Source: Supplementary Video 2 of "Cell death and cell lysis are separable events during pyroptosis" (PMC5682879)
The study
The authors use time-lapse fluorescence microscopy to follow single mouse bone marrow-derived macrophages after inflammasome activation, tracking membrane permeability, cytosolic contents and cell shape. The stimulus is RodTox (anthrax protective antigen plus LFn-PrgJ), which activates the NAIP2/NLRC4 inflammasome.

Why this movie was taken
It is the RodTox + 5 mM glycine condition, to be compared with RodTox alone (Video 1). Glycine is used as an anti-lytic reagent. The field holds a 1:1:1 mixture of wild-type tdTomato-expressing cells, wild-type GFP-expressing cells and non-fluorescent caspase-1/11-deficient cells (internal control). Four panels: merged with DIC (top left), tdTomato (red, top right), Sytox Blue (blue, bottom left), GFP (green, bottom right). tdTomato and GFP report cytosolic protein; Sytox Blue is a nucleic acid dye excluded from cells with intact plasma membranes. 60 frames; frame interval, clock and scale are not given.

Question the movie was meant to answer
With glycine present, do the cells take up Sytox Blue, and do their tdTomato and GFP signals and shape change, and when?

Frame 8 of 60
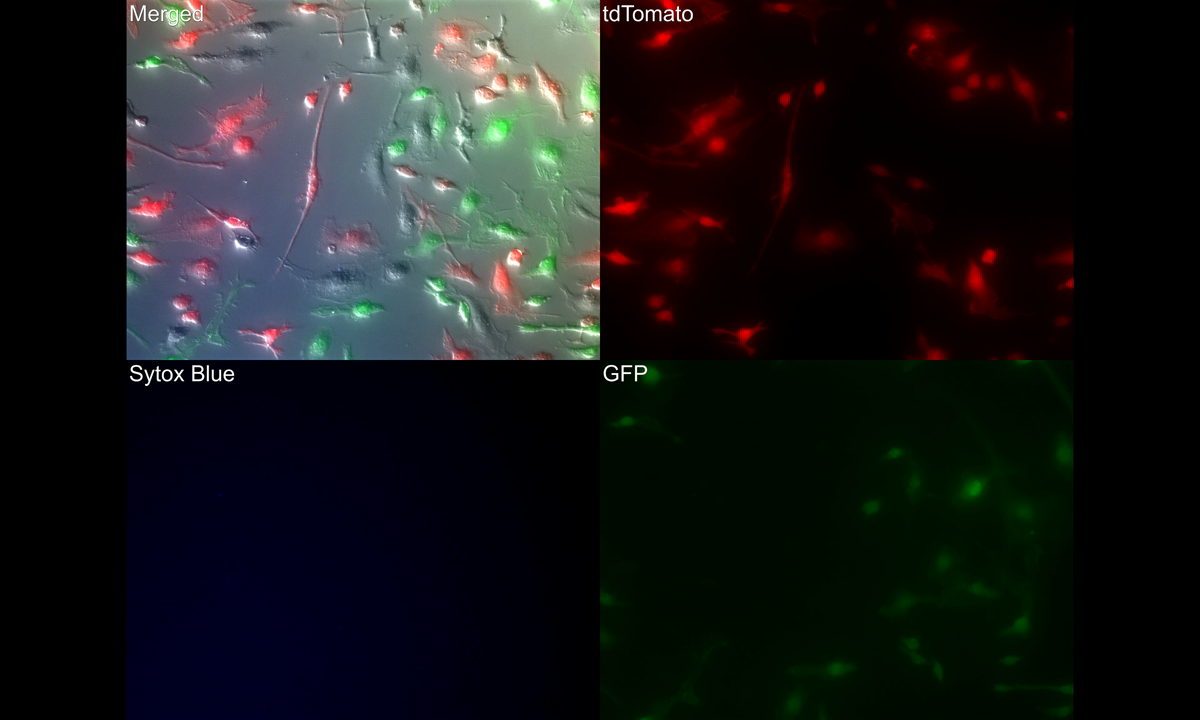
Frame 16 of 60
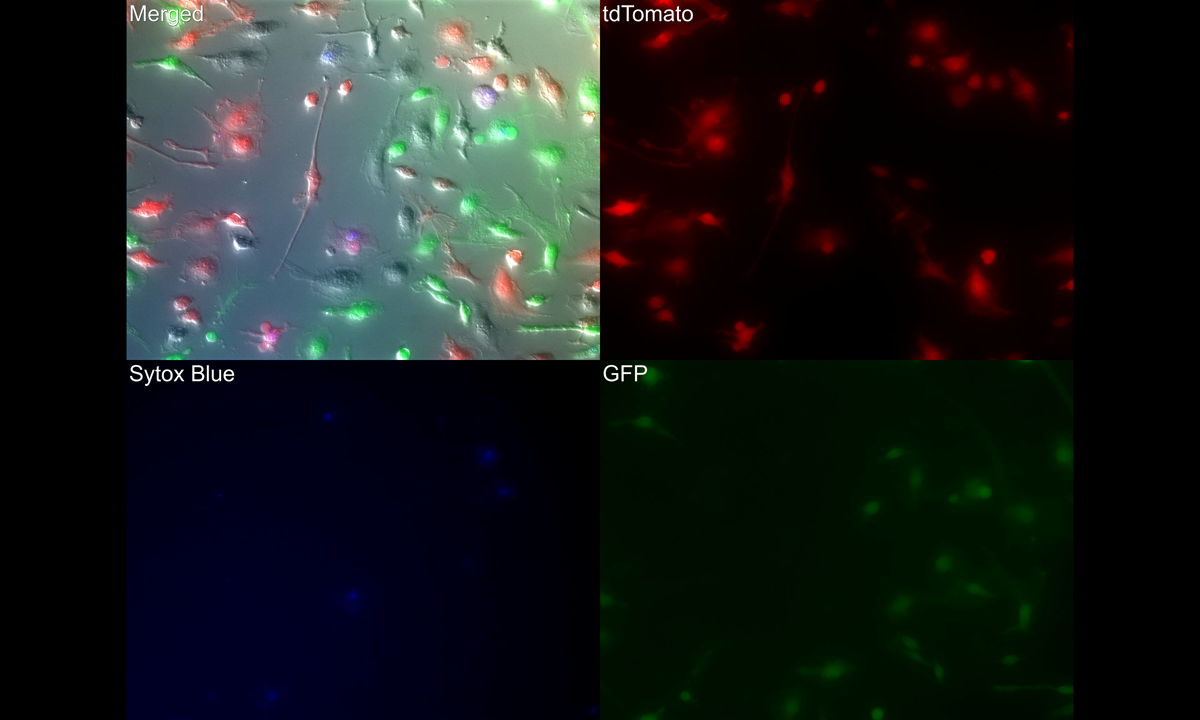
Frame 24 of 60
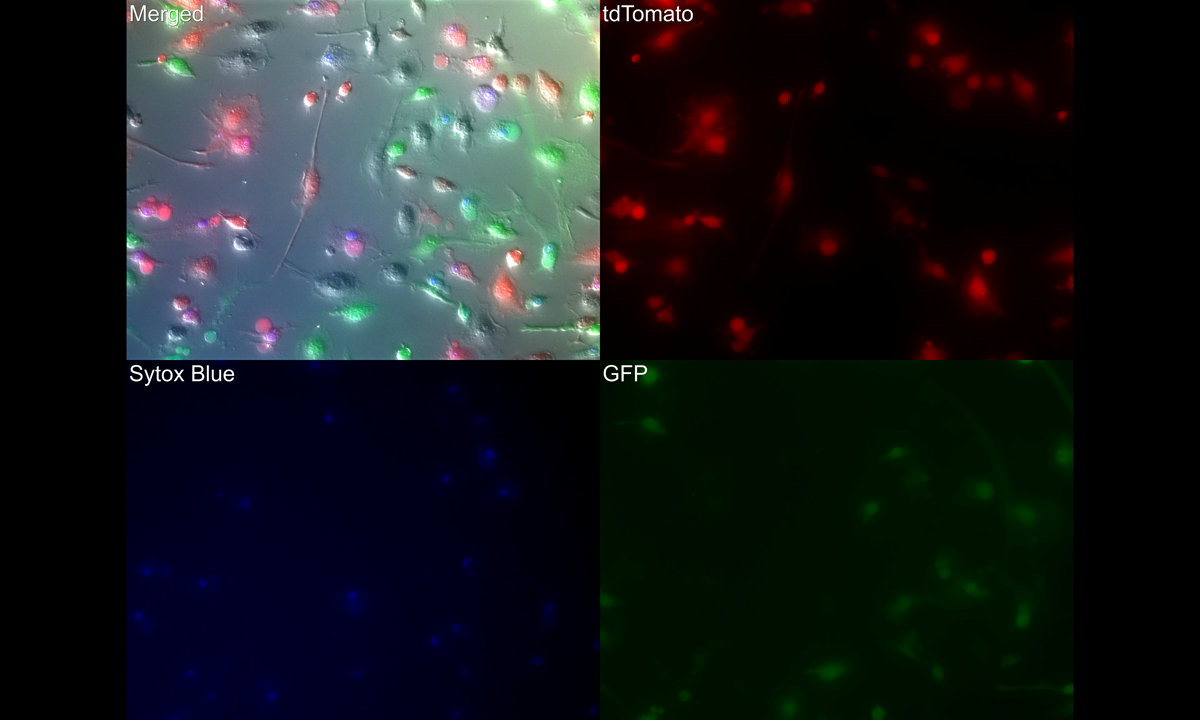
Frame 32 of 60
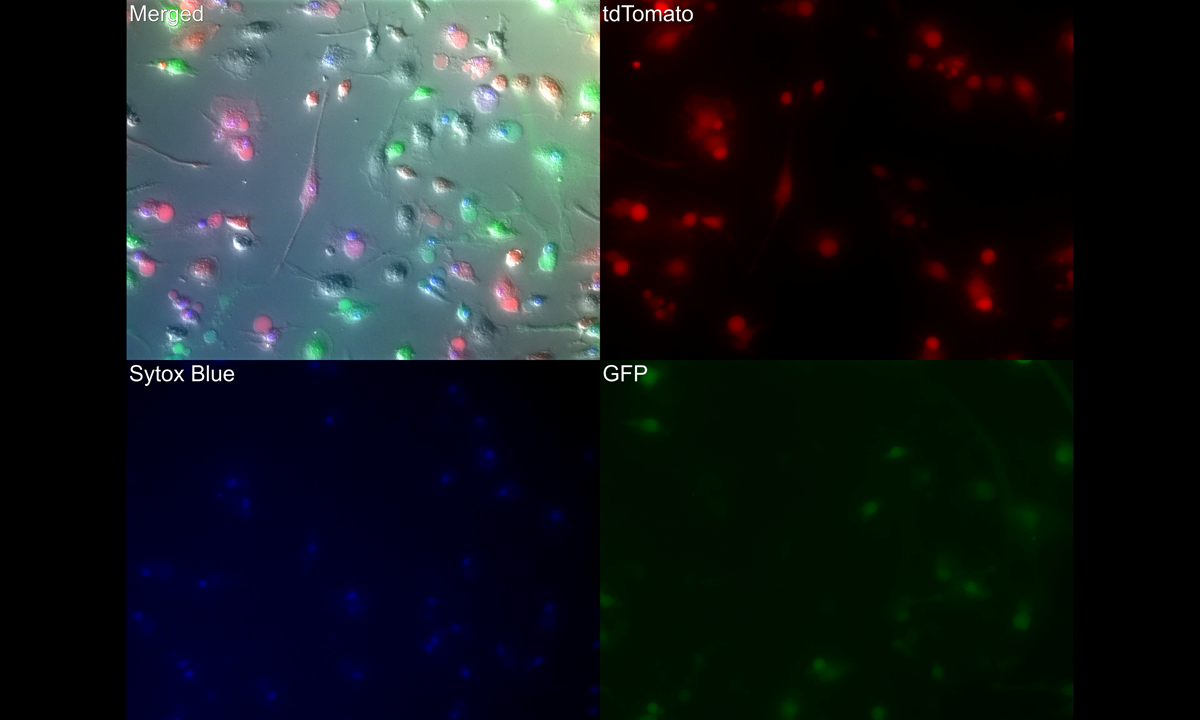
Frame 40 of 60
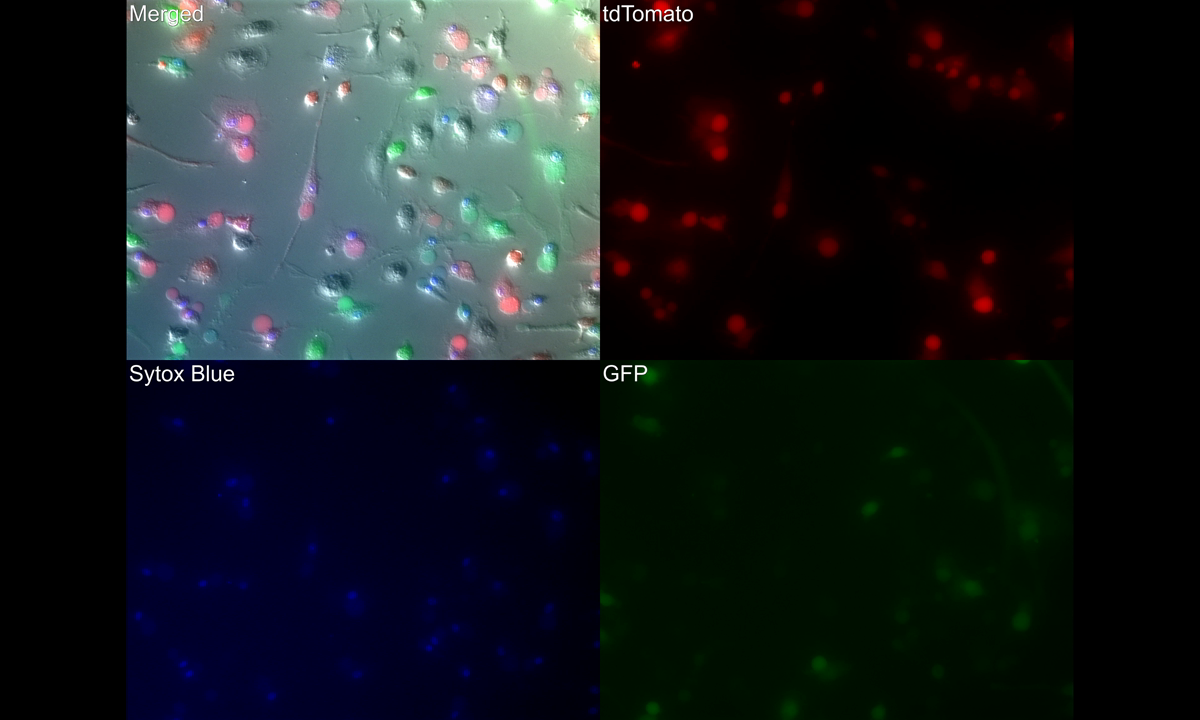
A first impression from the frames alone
Non-fluorescent (probably caspase-1/11-deficient) cells round up and become granular without admitting Sytox Blue. Seen: several reporter-less cells that are spread or elongated at frame 1 become compact, rough and rounded, mostly by frames 20-32, and keep that shape to frame 60 with no clear nuclear stain. The notes mention only modest early contraction and use these cells mainly as dye-negative controls, but their shape is not stable. Established knowledge: in caspase-1-deficient macrophages, NLRC4 can recruit ASC and caspase-8 and drive slower, apoptosis-like death. Inference: shape change may separate from permeability here, through a caspase-1/11-independent response to RodTox, signals from dying neighbours, or glycine, medium or imaging stress. Reporter-less identity is probable, not proven.

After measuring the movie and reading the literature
Dye-free macrophages shrink in, but not only mutants
In one glycine-treated field, 7 of 10 scored reporter-less (probably caspase-1/11-deficient) macrophages pull in without clear uptake of the membrane-leak dye, but about 5 of 9 scored normal neighbours also pull in before they take up dye, so the change is not specific to the mutants and its cause is untested.

The tests that would assign a cause (glycine alone, medium alone, Nlrc4 deficiency, caspase-8 inhibition) are not in the supplied movies and could not be run. What follows is therefore a description of one field, with cause open.

Macrophages lacking caspase-1/11 should stay intact beside dying wild-type neighbours. In the RodTox plus glycine movie, reporter-less cells do stay largely dye-free but do not keep their shape. Seven of ten scored cells pull in, mostly by frames 20-32: five of eight by measurement (for example A from 104 to 56 pixels, B from 80 to 40) and two more by eye. Two do not shorten and one changes weakly. Sytox is near background in nine of ten; the tenth has a speck from frame 1. Not every measure agrees: F shortens without clear rounding, K's final length depends on threshold, and a contaminated spread measure shows a fall in only three of ten.

So shape change does separate from permeability, as the first reader said. It is not, however, peculiar to the presumed mutants. Among nine wild-type reporter cells still dye-free at frame 20, four shorten to 0.74 or less of their starting length; a fifth does so by eye, and a sixth, apparently the strongest, is discounted because its thin processes remain visible. That makes a field-wide retraction the best reading, about even odds; handling, medium, glycine, light, and signals from dying neighbours are not separated.

Whether glycine matters is unresolved. In RodTox alone, reporter-less cells mostly stay long, and two of eight reach a ratio of 0.79 or less against five of eight with glycine, but the comparison is not significant (p=0.10). My earlier wild-type comparison used unequal selection and is withdrawn; with all dye-free cells it is about p=0.10. One RodTox-only wild-type cell also shortened before dye.

Apoptosis remains a rival. The source paper reports dye-free rounding and blebbing in 41% of Gsdmd-deficient cells, and Video 5 shows it as bright, spiky rounding. NLRC4-ASC-caspase-8 death of caspase-1/11-deficient macrophages is known. The early contraction here is smoother and shared with wild-type cells; two reporter-less cells that turn bright and compact late may be apoptotic, but no caspase or mitochondrial signal is available.

The paper gives the caspase-1/11-deficient cells only as 'data not shown', with no description of shape. Dye-free rounding is known in kind. What is left is a modest caution about this field's internal control; measuring cell length in the authors' concurrent glycine-alone wells would be the direct check.

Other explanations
1) NLRC4-ASC-caspase-8 apoptosis in caspase-1/11-deficient cells: about 15% for the early contraction, perhaps 40% for the two late bright compact cells. For: known pathway (PMC5830643, PMC5542441); Gsdmd-/- cells round and bleb in Video 5. Against: wild-type neighbours contract before dye; the early form is smooth and granular, not spiky. Test needed, cannot be run: caspase-8 inhibitor or caspase-3/7 reporter.
2) Toxin or NLRC4 effect upstream of caspase-1, shared by both genotypes: about 15%. For: shared contraction. Against: only the weaker response in Video 1, a contrast that is not significant and is confounded by different dye timing (spots plateau by about frame 20 in Video 1, rise to frame 60 in Video 2).
3) Dim wild-type cells mistaken for mutants: about 5%; most stay dye-free to frame 60 while many wild-type cells stain. Genotype was not tested.
4) Focus, drift or display artefact: about 5%; drift under 2 px and individual tips retract.
Remaining 10%: other or mixed causes.

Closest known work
Nearest: PMC5682879 (source, opened): 41% of Gsdmd-/- BMMs round, shrink and bleb without Sytox under RodTox. Same: dye-free shape change. Differs: genotype, and abrupt blebbing form.
PMC5830643 (opened, passages): Casp1-/-Casp11-/- BMDMs given flagellin die by an NLRC4-ASC-caspase-8 apoptosis-like route, slower than wild type, chromatin condensation at 6 h. Same genotype and sensor; differs in electroporated flagellin, longer times and eventual YOYO-1 uptake.
PMC5542441 (opened, passages): Naip5/NLRC4/ASC activates caspase-8 in Casp1/11-/- macrophages with GSDMD-independent pores; Legionella infection.
PMC6294780 (opened, passages only): events before dye entry in LeTx/FlaTox pyroptosis; the passages seen did not describe this contraction.
PMC7408007, PMC6459844, PMC9754625: abstract openings only.
Left as new: only that, in one glycine field, reporter-less and dye-free wild-type cells both contract early; cause unknown.

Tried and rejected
Withdrawn: the wild-type Video 2 v Video 1 test (p=0.009), because selection differed between movies. Loose texture mask leaked into background. Gradient-weighted spread was contaminated by neighbours and disagreed with visible retraction; its contrary numbers are reported. G and I lengths unreliable; D affected late by an arriving cell. Of 13 wild-type boxes in Video 2, three with detected onset at frame 1 (specks or neighbours) and one with onset at frame 13 were left out, leaving 9. Of 12 in Video 1, six with detected onset at or before frame 20 were left out, leaving 6. Apparent Sytox in G and K is neighbour signal. Mutant-specific rounding is not supported, because dye-free wild-type cells also contract.

